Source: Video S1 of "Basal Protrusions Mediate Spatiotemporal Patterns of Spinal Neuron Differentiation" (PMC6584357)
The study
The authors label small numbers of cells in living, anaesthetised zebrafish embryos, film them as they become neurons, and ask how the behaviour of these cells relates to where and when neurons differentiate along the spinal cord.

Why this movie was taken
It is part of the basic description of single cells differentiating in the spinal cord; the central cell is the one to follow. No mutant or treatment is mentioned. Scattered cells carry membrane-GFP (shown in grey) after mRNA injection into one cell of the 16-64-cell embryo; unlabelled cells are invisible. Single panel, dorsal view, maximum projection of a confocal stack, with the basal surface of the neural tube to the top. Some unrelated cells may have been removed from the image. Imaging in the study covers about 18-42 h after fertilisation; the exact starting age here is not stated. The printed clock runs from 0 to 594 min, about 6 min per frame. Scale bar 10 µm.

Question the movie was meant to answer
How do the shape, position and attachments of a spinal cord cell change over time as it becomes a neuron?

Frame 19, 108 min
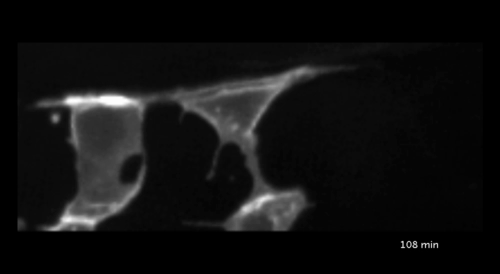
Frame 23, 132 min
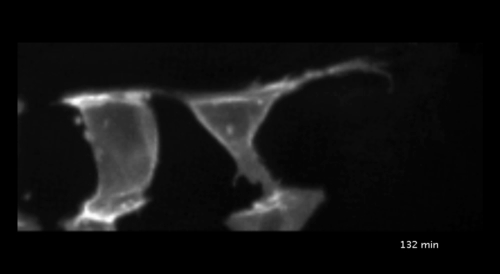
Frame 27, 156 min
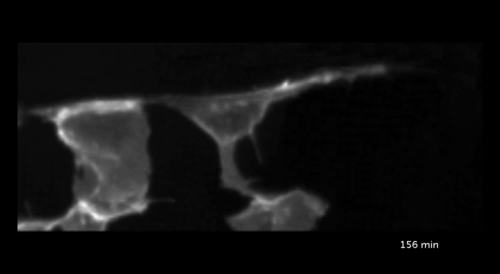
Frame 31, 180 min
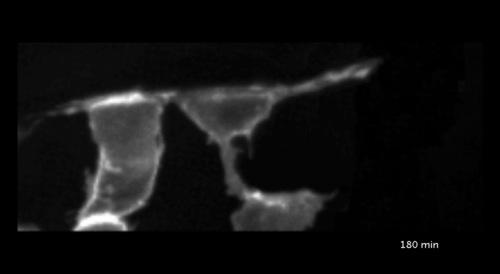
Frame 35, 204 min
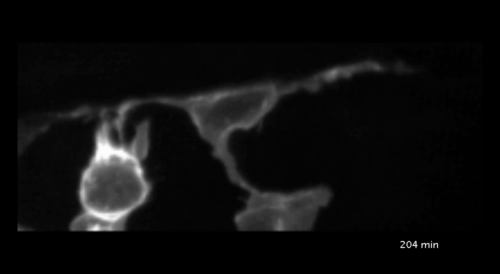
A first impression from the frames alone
Long-lived, opposed basal arms form before apical release and are not the later axon. From about 102 min the cell carries a stable arm on one side and a thinner one on the other while still joined to the midline. Their tips change every few minutes but the shafts last for hours. Both are lost before the axon appears from another site after the cell has become compact. Zebrafish spinal neurons are reported to make microtubule-based, DeltaD-bearing basal protrusions (PMC7550624), so these arms could carry lateral inhibition over more than one cell diameter and help space neurons. This movie shows the geometry and lifetime, not the signalling.

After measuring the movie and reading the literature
Newborn spinal neurons grow temporary arms before axons
Before growing its axon, the one young zebrafish spinal neuron followed here holds out two arms along the outer surface of the spinal cord for about four hours and then pulls them back; this is real, but it is the main published result of the paper the movie comes from.

What cannot be tested here comes first: the movie has no Delta or Notch signal, no ablation and no depth information, so it shows shape, order and duration in one cell only.

Within that limit the first reader's observation holds. The right arm is missing at 96 min and present at 102 min, and its shaft is found in every frame up to 294-312 min, depending on distance from the cell. Its length has a median of about 16 µm and a maximum of about 25 µm, possibly clipped by hand-painted masks. It shortens abruptly between 312 and 318 min, and little is left by 342 min. Outgrowth of the axon begins at about 460-475 min, low on the left side, after about two hours without arms.

Some measurements qualify the claim. The left arm overlaps the neighbour for most of the movie; an unbroken line is found in 6 of 6 frames while the neighbour divides, about 19 µm long, but the neighbour's own fibres touch it. The link to the midline is strong when the arms form but fades to near background at 306-312 min, just before they collapse. So 'joined throughout' is not strictly shown.

Arms are lost before axon growth in 3 of 3 spinal cells viewed, counting this one. Their formation is seen from the start only in this one. The non-apical progenitor is less tidy: one arm outlasts both detachment and division, to about 524 min, and an axon then appears on the same side. Long arms are absent in the one telencephalon movie and the one laminin-depleted movie.

None of this is new. It is the title result of PMC6584357. The caption of this movie gives protrusions from 102 to 348 min, and Fig. 1B shows this cell. The authors saw the transition in more than 100 neurons, with full retraction before the axon in 27 of 31 and no axon arising from an existing protrusion in 3D. Fig. S1 plots the arm lengths and Fig. S2 shows microtubule comets. The signalling idea is theirs too: DeltaD on the arms, a raised Notch reporter beneath them, and closer spacing in laminin mutants. The review the first reader cited restates that work.

Cause remains less secure than form. The signalling evidence is correlative or affects the whole tissue, and I found no single-arm ablation. The possible order 'release, then arm collapse' rests on one projected cell, is weakened by the progenitor movie, and falls within variation the paper already reports.

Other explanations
1) An arm becomes the axon. FOR: 2D projection; in mmc4 the axon emerges on the arm's side soon after its loss. AGAINST: about 2 h with no arm before outgrowth in this cell; the authors' 3D reconstructions found axons never came from an existing protrusion, and 27 of 31 fully retracted first. About 0.02 for this cell. 2) The left arm is the neighbour's. FOR: overlap in most frames, and retained mitotic fibres touch it. AGAINST: unbroken path in 6 of 6 frames at 198-228 min; authors' colouring. About 0.1 for the part past the neighbour, about 0.03 for all. 3) Exploratory processes with no signalling role. FOR: no readout here; no single-arm perturbation found. AGAINST: Delta, Notch reporter and lamc1 data. About 0.2; same morphology. 4) Editing artefact. FOR: duplicates and masking. AGAINST: about 35 consecutive frames and recurrence. Below 0.01 for the arms, though tip lengths may be clipped.

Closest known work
PMC6584357 (source, opened): identical finding, same cell, plus the signalling interpretation; nothing is left as new. PMC7550624 (opened, passages): review restating bidirectional microtubule-based arms, 42.6 µm, 6.8 h, DeltaD-enriched, withdrawn before the axon; it cites the source paper for this, so it is not independent support. PMC3087191 (not opened, abstract opening): retinal ganglion axons emerge basally on laminin contact; different tissue.

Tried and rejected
Left-arm length by ridge tracing over the whole movie: rejected, the trace merges with the neighbour and reaches the frame edge; limited to frames 34-39 by a path test. Single-threshold connected components for the arm: fails on the dim late arm; replaced by ridge contrast and fixed columns. Bridge intensity as an exact detachment time: rejected, noisy and rising again with filopodia and the rounding midline cell. Apical release as trigger of arm collapse: weakened by mmc4. Also noted: the Video S3 caption says arms are almost completely retracted by 372 min, but a thin arm remains visible to about 524 min in the pixels and Fig. 3B plots about 38 µm at mitosis.

